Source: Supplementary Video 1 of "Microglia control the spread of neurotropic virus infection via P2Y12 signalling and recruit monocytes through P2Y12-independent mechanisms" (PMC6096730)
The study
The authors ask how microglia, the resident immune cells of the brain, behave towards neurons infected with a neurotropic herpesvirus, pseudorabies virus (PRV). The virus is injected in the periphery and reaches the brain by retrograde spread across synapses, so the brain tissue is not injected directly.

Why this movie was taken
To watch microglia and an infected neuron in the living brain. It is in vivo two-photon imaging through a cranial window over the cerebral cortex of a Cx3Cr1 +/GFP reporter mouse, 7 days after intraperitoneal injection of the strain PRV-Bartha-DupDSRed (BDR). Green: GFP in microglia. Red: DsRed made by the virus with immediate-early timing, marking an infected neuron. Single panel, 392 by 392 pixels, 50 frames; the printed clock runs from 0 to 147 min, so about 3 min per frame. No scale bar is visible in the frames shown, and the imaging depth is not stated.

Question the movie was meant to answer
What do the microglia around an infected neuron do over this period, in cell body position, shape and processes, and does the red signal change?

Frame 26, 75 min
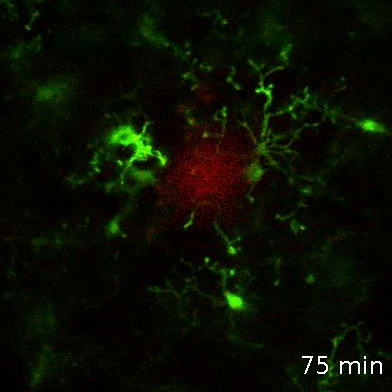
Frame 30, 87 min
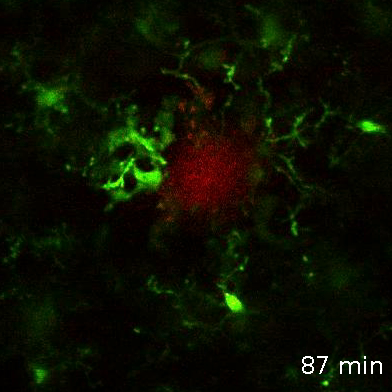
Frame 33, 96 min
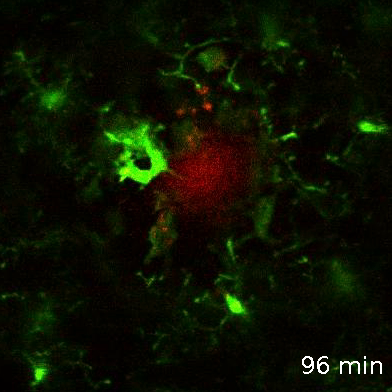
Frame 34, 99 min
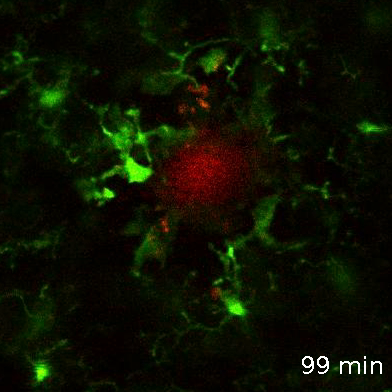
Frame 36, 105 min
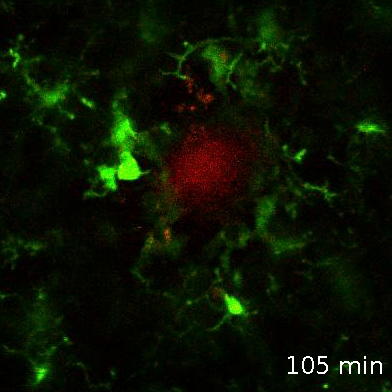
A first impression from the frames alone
Thin-process contact gives way to broad amoeboid forms on several sides within about 3 to 6 min. At 84 min knob-tipped thin processes still reach the neuron from above, from below and from the far side. By 87 to 90 min most are gone, broad sheets and hazy bodies line the margin, and DsRed puncta become distinct above and then below. The lower microglia and the distant far-side cell stay recognisable. Near-synchrony on opposite sides would fit one event in the neuron, such as membrane leakage or a burst of ATP release, better than cells responding independently. A small focal jump in the same interval is the main alternative, because the far-side arbor fades too.

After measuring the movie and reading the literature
Gradual immune ring, one abrupt-looking thinning of branches
Around one virus-infected neuron in a living mouse brain, thin microglial branches are lost quite quickly near 81-87 minutes, but the pale rounded cells and red debris that seem to replace them build up gradually and start earlier, and the frame just before the apparent switch is itself off-trend.

What cannot be tested comes first. The movie shows one neuron in one animal, with no z-stack, membrane dye, ATP sensor or cell-identity marker. No other supplied movie is an in vivo time-lapse. Cause and mechanism are therefore inference.

The first reader saw thin contacts give way to broad bodies between 84 and 90 minutes. Part of this holds. Thin-process area near the neuron makes one of its largest falls then: -487 pixels at frames 29 to 30, rank 1 of 49. I had suspected that frame 29 created this; it did not. Skipping it, the loss from 28 to 30 still ranks first or second of 48, and all three measured sides decline, the right most and the top least. Retraction and departure from the image plane cannot be separated.

The replacement is not a switch. Pale area grows from 81 to 120 minutes, its 87-minute step is below one standard deviation, and its largest rises fall at different times on different sides. Puncta are also older: they rise through frames 25 to 28, dip at frame 29, then return. The dip appears in all nine threshold settings.

Frame 29, the reader's "before" image, is the most deviant of 48 frames both near and far from the neuron. Four of six distant cell bodies dim and two brighten, which suggests an axial excursion more than dimming, though most single excursions are within the usual range. The stack spacing was 4.6 micrometres. Depth alone is not enough, because change is greater near the neuron (correlation 0.65) than far away (0.83).

A single neuronal event is not shown. Loss of thin processes on three sides fits it, but puncta and bodies precede it, sides fill at different times, and DsRed does not fall. A small leak or ATP release remains possible; the paper reports nucleotide release in culture without annexin V or propidium iodide signal early in infection.

The nearest known work is the source paper, whose Fig. 2c prints both states at 66 and 90 minutes. Its velocity plot covers only 33-60 minutes, and Supplementary Fig. 2 is fixed electron microscopy. Rounding within minutes is known at laser-ablated zebrafish neurons, and process retraction toward an amoeboid form is standard purinergic biology. Only the timing in one neuron is left as new.

Who the pale bodies are stays open. They are dimmer than three ramified cell bodies in the same frame, which could mean monocytes or simply flattened or out-of-plane microglia.

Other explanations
1. One neuronal event (leak or ATP burst) drives all sides: about 8%, cause untested. For: thin loss on 3 of 3 sides over 6 min, concentrated near the neuron. Against: puncta and bodies precede it; pale rises staggered; neuronal DsRed peak 81, 97, 103 at frames 29-31 and about 150 at the end, against a large leak but not against a small leak or ATP release.
2. Depth change alone, no local biology: about 12%. For: frame 29 deviates far from the neuron too; far pale area steps +2182 at 29->30, second-largest. Against: near/far asymmetry; later growth.
3. Thin-process microglia themselves retract and round up in 3-6 min: about 15%. For: ranked thin loss. Against: the lower cell and spindle cell remain, and no process was seen turning into a sheet; individual cells could not be followed.
Identity of the pale bodies is a separate, untested question: amoeboid microglia (flattened or out of plane) most likely, monocytes about 15-20%.

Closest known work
Nearest: PMC6096730 (opened; source), same movie, same two states in Fig. 2c. Left over: only the timing within 69-87 min, from one neuron.
PMC4553390 (opened): zebrafish spinal microglia extend processes, move and become spherical within minutes of laser ablation of a neuron, engulfment in 27 min on average. Same sequence; differs in organism, trigger and single responding cell.
PMC5501159 (opened): mouse cortex, single CX3CR1-GFP microglia engulf 2Phatal-killed neurons, no acute process response; no virus.
PMC7290360 (opened): review of ATP/P2Y12 process extension, then retraction with A2A upregulation and amoeboid form.
Seven searches: no other in vivo time-lapse of microglia at a virus-infected neuron seen in the titles and openings returned.

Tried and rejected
My earlier claim that frame 29 and the right arbor account for most of the apparent switch: narrowed, because the 28->30 thin loss survives without frame 29. Lateral drift: at most about 1 px per frame, none notable at 29-31. Frame-wide dimming: mean green 15.3, 13.7, 15.3 at frames 28-30 contributes, but 2 of 6 somata brighten. Whole-neuron DsRed loss: not seen. Fixed-ROI thin fractions: top 10, 9, 7%, bottom 18, 14, 11% at frames 28-30, a decline without a clear single step. Green within 40 px not used, red dominates there. Frame 29 being closer to earlier depths: not supported, its far correlation with frame 25 (0.75) is no higher than frame 28's (0.79). Speed and fate of pale bodies not measured.

